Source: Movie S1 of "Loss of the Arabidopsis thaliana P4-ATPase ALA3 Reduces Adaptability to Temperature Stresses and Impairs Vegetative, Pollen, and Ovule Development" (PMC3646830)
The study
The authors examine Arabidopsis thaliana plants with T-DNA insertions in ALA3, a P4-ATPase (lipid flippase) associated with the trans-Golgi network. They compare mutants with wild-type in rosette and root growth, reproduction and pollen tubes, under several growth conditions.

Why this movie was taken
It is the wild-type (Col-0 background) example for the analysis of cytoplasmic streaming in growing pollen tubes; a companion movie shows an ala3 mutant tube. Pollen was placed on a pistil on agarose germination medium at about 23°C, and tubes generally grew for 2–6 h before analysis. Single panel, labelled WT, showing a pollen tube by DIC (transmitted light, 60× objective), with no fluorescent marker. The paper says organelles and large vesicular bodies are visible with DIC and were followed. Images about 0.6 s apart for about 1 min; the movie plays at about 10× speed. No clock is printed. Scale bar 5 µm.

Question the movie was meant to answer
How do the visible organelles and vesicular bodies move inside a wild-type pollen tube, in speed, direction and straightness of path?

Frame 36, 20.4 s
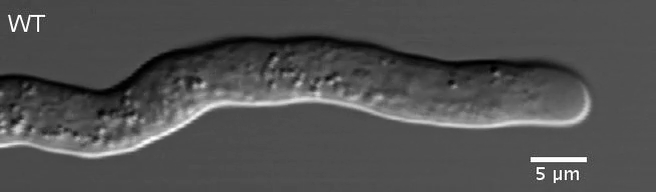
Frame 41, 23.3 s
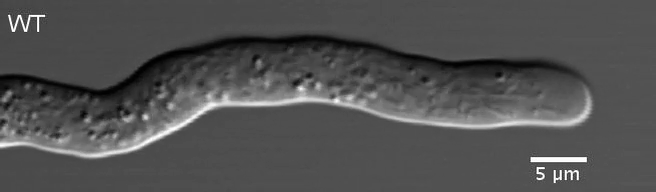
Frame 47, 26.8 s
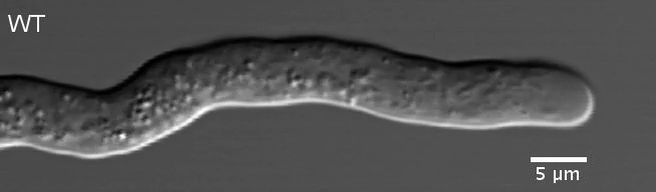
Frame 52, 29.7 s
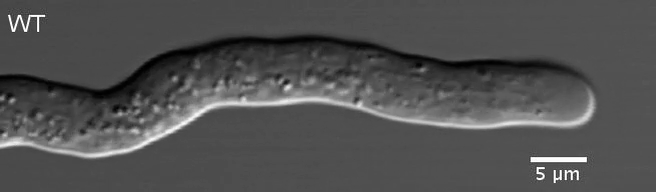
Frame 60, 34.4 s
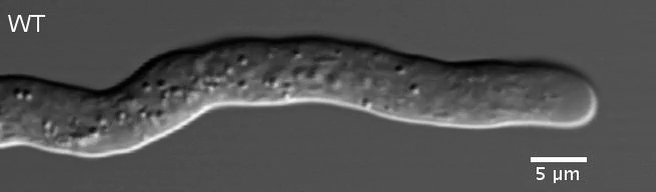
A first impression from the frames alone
Large organelles withdraw from the front of the tube while small bodies stay or move closer to the tip. Seen: the most tipward conspicuous large organelles lie about 8-11 µm behind the tip at 18.6-23.3 s, about 16-17 µm behind at 34-39 s, and about 20-21 µm behind from 44-47 s to the end. Tip growth in that time is only about 1 µm, so it cannot explain the change. In the late frames the front 20 µm holds mainly fine streaks and small bodies, with a fairly abrupt edge to coarser contents behind, while small bodies occupy the base of the clear zone. The notes describe rearward bouts but not this net redistribution by size. Inference: tipward delivery of large organelles may stop at a more basal turnaround point while small cargo continues, so there may be a second, movable size filter well behind the apical fringe. A change of focal plane or chance in a small population could also produce it.

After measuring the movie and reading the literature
Few bright organelles pass; no clear withdrawal
In one wild-type pollen tube no conspicuous organelle was newly seen near the front during the last 16 seconds, but only about seven such bodies visited the front in the whole minute, so their ordinary forward-and-back trips are enough to explain the gap and a moving size filter is not supported.

A pollen tube moves organelles forward along its cortex and back through its middle, and larger ones normally turn round behind a clear tip zone. The first reader proposed that in this wild-type tube the large organelles withdrew as a group, from about 9 to 20 µm behind the tip, while small ones stayed forward.

What could not be tested comes first: there is one wild-type tube, one minute and one plane, with no z-stack and no label. Cause is untested.

The positions named are real. The most tipward bright body lies at 9-12 µm around 14-23 s, 16-18 µm around 33-40 s and 20-24 µm late, and growth of 2.05 µm cannot explain it. But the record opens at 16-18 µm, so the reader's starting point is its extreme. The front then goes back, forward and back again.

The front is made of very few bodies. Three bright ones are there at the start, four more arrive by 44 s and none afterwards. A 16 s gap at that rate has probability 0.23, or 0.11 to 0.48 with other thresholds. After correction for searching for the best change point, p is 0.10 to 0.44; without it, 0.05-0.06. These tests are weak: they do not show a withdrawal and do not exclude a lull. At the end bright bodies are advancing, one from 29.1 to 21.9 µm at 0.60 µm/s, equal to the paper's mean wild-type speed.

Focus matters. The body nearest the tip loses more than half its contrast while moving back only 1 µm, so it fades rather than being seen to withdraw. The upper tube edge loses about 20% of its gradient, though the lower edge and bright bodies farther back do not change. Scaling the detection threshold for this changes the front at moderate contrast but hardly at the highest contrast, which is a point for a real late gap.

The size part is not shown. Conspicuous and faint bodies differ about twofold in contrast but only about 10% in fitted width. The rise of faint bodies near the apex is real but small and partly transient.

The single ala3 tube has a slight late rearward tendency at one threshold and none at another, so it neither repeats nor excludes the finding.

The paper gives speed and straightness, not position, and no supplement shows this experiment. Size-dependent turnaround at the subapex is already described with labelled endosomes and vesicles. What remains new is at most an unproven 16 s pause in one tube. Longer movies of several tubes with z-stacks would decide.

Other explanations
1. Focus or bodies leaving the plane (contributing, about 40%, not exclusive). For: the upper-edge gradient falls to 0.80-0.83 of its start, and rescaling the threshold changes the >18 front strongly in some blocks. The body nearest the tip drops from lobes -36/+36 at 22.7 s to -16/+13 at 27.4 s while moving back only from 8.4 to 9.4 µm, so its disappearance is mostly fading. After that its identity is ambiguous. Against: the lower edge near the front is nearly unchanged (35.4 to 35.6; 40.6 to 39.6), bright bodies at 20-30 µm keep contrast, and the >22 front is little altered by rescaling.
2. A real temporary lull in delivery (about 15%): 0 arrivals in 16 s; growth slows 0.038 to 0.027 µm/s in the last third. One event, link untested.
3. Movable basal turnaround or second size filter (about 5%). For: late front about 5-6 µm further back, faint bodies still near the apex. Against: earlier advances and returns, advancing bright bodies at the end, no size classes.
4. Compression making the abrupt edge: not settled. No strong 16-pixel periodicity in mean gradients, but single-frame edge positions cluster at some residues of 16 (13, 14 and 12, 12 of 104 against 6.5 expected). A texture fall at similar columns exists early, and the late edge moves with advancing bodies, so it is not purely compression.
5. Tip growth: rejected as cause.

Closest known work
Nearest: PMC7744591 (opened, passages), review of Arabidopsis pollen tube actin. Large ARA7 endosomes go forward on cortical actin, reverse at the subapex and return; small RabA4b vesicles continue to the tip; the apical actin structure is a barrier to large organelles. Same: size-dependent turnaround and central rearward flow. Left as new: only a possible 16 s gap in arrival of high-contrast bodies in one tube, not established.
PMC4844360 (opened, passages): clear zone 5-10 µm, some vesicles retained, other vesicles and organelles sent back.
PMC3402901 (opened, passages): mitochondria follow reverse flow, enriched subapically, usually excluded from the tip.
PMC6321563 (opened, passages): losing longitudinal cables alters reverse-fountain streaming.
PMC10346980 (opened, passages): lipid droplets move by actomyosin in Arabidopsis pollen tubes; no front position in the passages.
PMC13012880 (opened, passages): other cell types.
No minute-scale withdrawal of an organelle front turned up in searches 10, 11, 18, 19, 21, 22; absence in these searches is weak evidence.

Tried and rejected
First matched-filter front contaminated by the moving tip edge; repeated without the front 3 µm. The uncorrected shift test was replaced by a search-corrected one. Single-frame fronts of 6-12 µm late are low-contrast apical bodies crossing the threshold, so several thresholds were used. Clear-zone depth from texture rises from 2.3 to about 4 µm, opposite to small bodies moving closer, but the measure is affected by the moving tip edge and was not used. My earlier wording that the frontmost body turned into a dark smudge was too definite: both lobes fade, then identity is lost. My earlier count of three clusters and 5-7 bodies is replaced by track counts, which themselves depend on threshold and linking.

